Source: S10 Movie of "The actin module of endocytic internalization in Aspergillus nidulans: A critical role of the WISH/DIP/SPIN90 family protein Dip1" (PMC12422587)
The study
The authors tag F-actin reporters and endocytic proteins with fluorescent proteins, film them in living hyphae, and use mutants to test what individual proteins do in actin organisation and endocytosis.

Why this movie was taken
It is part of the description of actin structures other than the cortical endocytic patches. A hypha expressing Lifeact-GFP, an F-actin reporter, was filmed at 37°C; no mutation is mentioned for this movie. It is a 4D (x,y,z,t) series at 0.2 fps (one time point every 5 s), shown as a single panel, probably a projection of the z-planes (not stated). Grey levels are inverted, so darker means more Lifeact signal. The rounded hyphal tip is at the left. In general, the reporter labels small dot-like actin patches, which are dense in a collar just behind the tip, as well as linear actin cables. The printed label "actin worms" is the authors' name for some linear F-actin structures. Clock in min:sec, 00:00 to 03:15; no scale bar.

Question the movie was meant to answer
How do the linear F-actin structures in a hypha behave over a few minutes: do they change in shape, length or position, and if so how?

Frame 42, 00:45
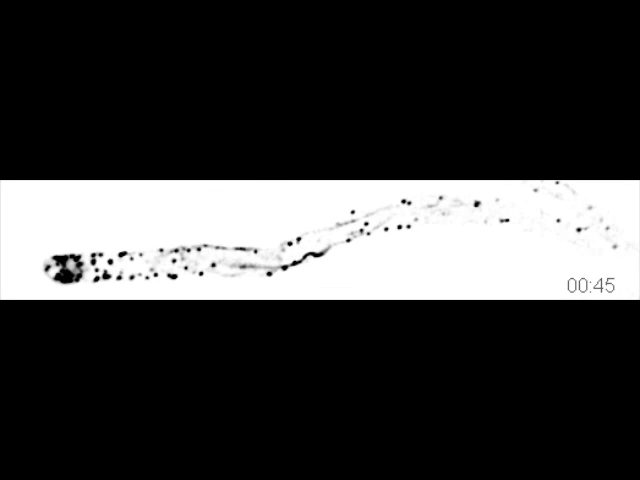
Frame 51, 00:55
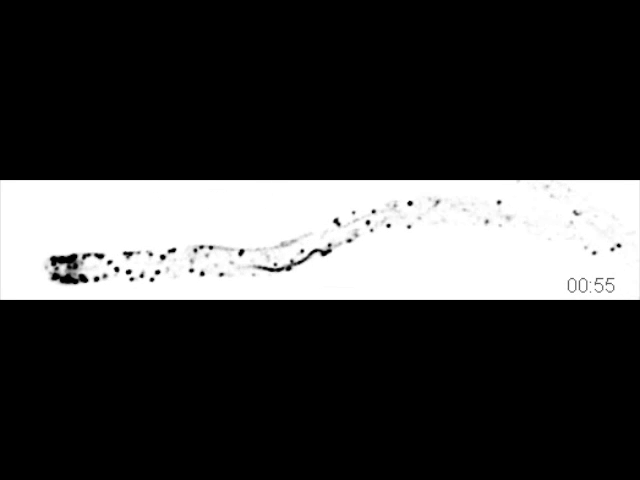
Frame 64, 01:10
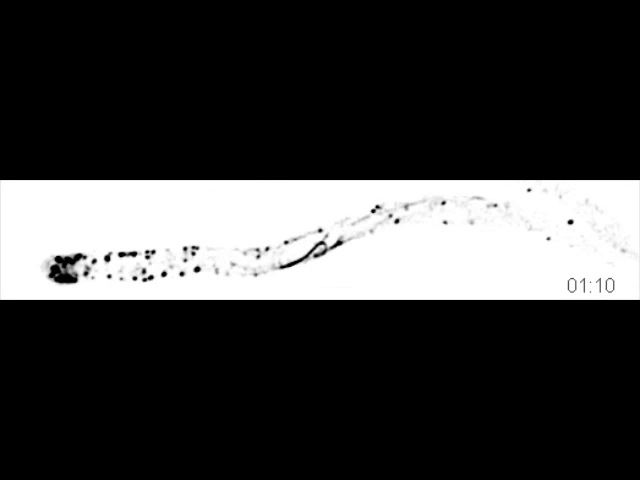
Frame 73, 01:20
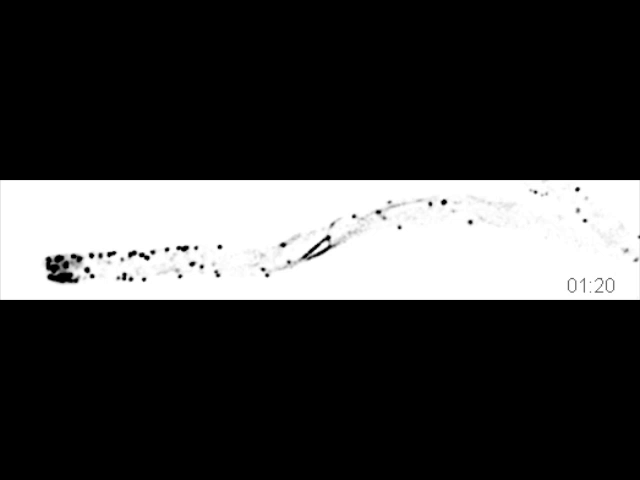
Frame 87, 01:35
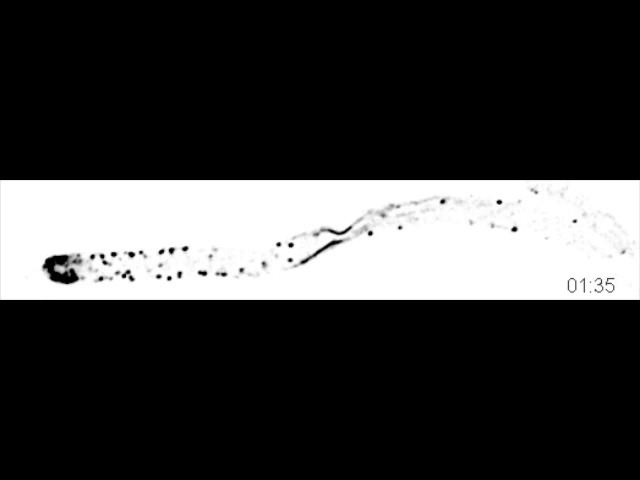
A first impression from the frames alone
Actin patches enter the apex from one flank first, around 00:50–01:05, possibly before the tip has fully stalled. Seen: from 00:50 the collar arm on one flank (the flank on which the worm starts) sends patches forward. By 01:00–01:05 it is a J-shaped arm curling in front of the collar, while the opposite arm has barely moved. Patches fill the dome at 01:15–01:20, a closed C follows by about 01:30, and it reaches the cell outline by about 01:40. This revises my notes, which dated the entry to 01:15 and placed it after the tip slowed. Known: in growing hyphae the endocytic collar normally stays behind the exocytic apex, and in Neurospora caps go with slow growth. Inference: endocytic sites may invade asymmetrically while growth is still slowing, so lost collar exclusion could contribute to the stall and not only result from it. The alternative is that the dome stopped advancing and the collar caught up unevenly.

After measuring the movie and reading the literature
Actin patches fill one slowed hyphal tip
In one filmed fungal hypha the tip had already lost most of its forward speed before endocytic actin patches filled its apex; the brief lead of one side is no larger than one-sided patches seen in tips that keep growing.

Missing tests come first. No wall outline, secretory marker or raw z-stack exists for this movie, so whether patch entry causes, follows or merely accompanies a stall is untested. A brightness-independent edge test did not confirm an exact time of slowing.

A growing Aspergillus hypha keeps its endocytic actin patches in a collar behind the apex, where secretion occurs. The first reader saw patches enter from one flank at 00:50-01:05, possibly before the tip stalled. The entry is real in this one hypha. A hook curls forward from the lower flank at 01:00-01:05; lower-flank signal leads in the foremost 10 pixels from 60 to 75 s, then the upper flank overtakes. At 00:50 there is no lower-flank lead, and the upper arm is not left behind: the lower arm had led by as much or more at 0-20 s.

Nor is one-sidedness special. Growing tips in S5 and S11 show patch signal in the foremost third on one side, in similar proportion, without the apex filling.

The tip covers about 7 pixels from 0 to 40 s, but -1.6 to +2.1 pixels from 40 to 100 s, on all six contours tested. The hook at 60 s and filling from 80 s therefore come after most of the speed is lost. The outline is fluorescence haze that brightens early and fades at 45-75 s, so when the slowing began is uncertain, and creep to about 120 s leaves room for a contribution to final arrest. The apical spot fades by 55 s, but it also dipped at 35 s without entry.

S12 is the only other movie of five that shows the transition: fast extension at 30-60 s, little advance to 85 s, lower flank entering at 80-85 s and upper near 110 s. Slowing comes first in 2 of 2 transitions. In S12, however, the apical spot fades during fast growth at 40-50 s without entry, so spot loss is not a reliable cue. S9 is filled from the start and creeps slowly.

The paper uses S10 for worms only; the Fig 5 legend ignores the late apical patches. The behaviour is in print for Neurospora: patches move to the apex when the Spitzenkorper disappears in normal hyphae, and invade its place as growth seems to slow in a coronin mutant. What remains is the same event in A. nidulans, with a flank order seen twice. I read it as a slowed tip over which the still-advancing collar closes, about 70% likely; the causal step is inference.

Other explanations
1. First reader's: one-sided invasion helps cause the stall. FOR: hook is real; slow creep to about 120 s leaves room for a share in final arrest; slowing time is uncertain. AGAINST: in 2 of 2 transitions most speed is lost before entry; growing S5 and S11 carry one-sided patches without stalling. About 10%.

2. Projection: the hook lies on the near or far cortex. FOR: S10 is a z-series in one panel, probably projected; no z-stack. AGAINST: S12 is captioned 3D (x,y,t presumed, single plane inferred) and shows flank-first entry at the outline. Could explain the J shape, not the filling. About 35% as contributor to shape; untested.

3. Display saturation broadens the collar. FOR: collar saturated throughout. AGAINST: tip-region total falls from 1224 to about 1000 while foremost-10-px area rises from 0 to about 100 px. Under 5%.

4. Apparent slowing comes from changing apical brightness. FOR: contours follow the haze; exact break not robust. AGAINST: 6 of 6 contours show far more advance at 0-40 than 40-100 s. About 15%.

5. Photodamage or heat triggers the stall. FOR: Methods mention damage after 2-2.5 min at 5 fps. AGAINST: S5 grew through 2 min at 5 fps. Concerns cause, cannot be decided.

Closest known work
NEAREST: PMC3365027 (opened), Neurospora coronin. SAME: in normal hyphae the collar keeps a constant distance 'except during occasional periods of Spk disappearance when the patches moved towards the apex' (Movie S2); in the crn-1 deletion, Lifeact shows the Spitzenkorper core disassembling, growth seeming to slow, and patches invading its place (Fig 5, Movie S4). DIFFERS: other species; in the passages read, no flank-by-flank timing and no order of slowing versus entry. Left as new: only the same behaviour in A. nidulans and the flank timing in two transitions.

PMC12387980 (opened), Neurospora: cap becomes collar as elongation rises and the Spitzenkorper appears; causality not established. Reverse transition.

PMC4371639 (abstract only): contact-induced asymmetry at Candida tips; a different process.

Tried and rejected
The exact slowing time of 15-25 s was withdrawn after a check. The claim that S5 and S11 show no entry at all was withdrawn: they show small one-sided signal. The order 'apical spot fades, then entry' was reduced to one event with contrary dips in S10 (35 s) and S12 (40-50 s). The first S12 tip contour caught the panel border (redone); the first S9 crop cut the tip off (redone). The -9 px lead at 50 s was set aside as a probable dropout. The S5 tip reached the crop edge late; its extension was remeasured with padding in a check. The S5 flank lead in a check drifts from about -16 to +14 px rather than varying about zero, so its SD is only a rough baseline.

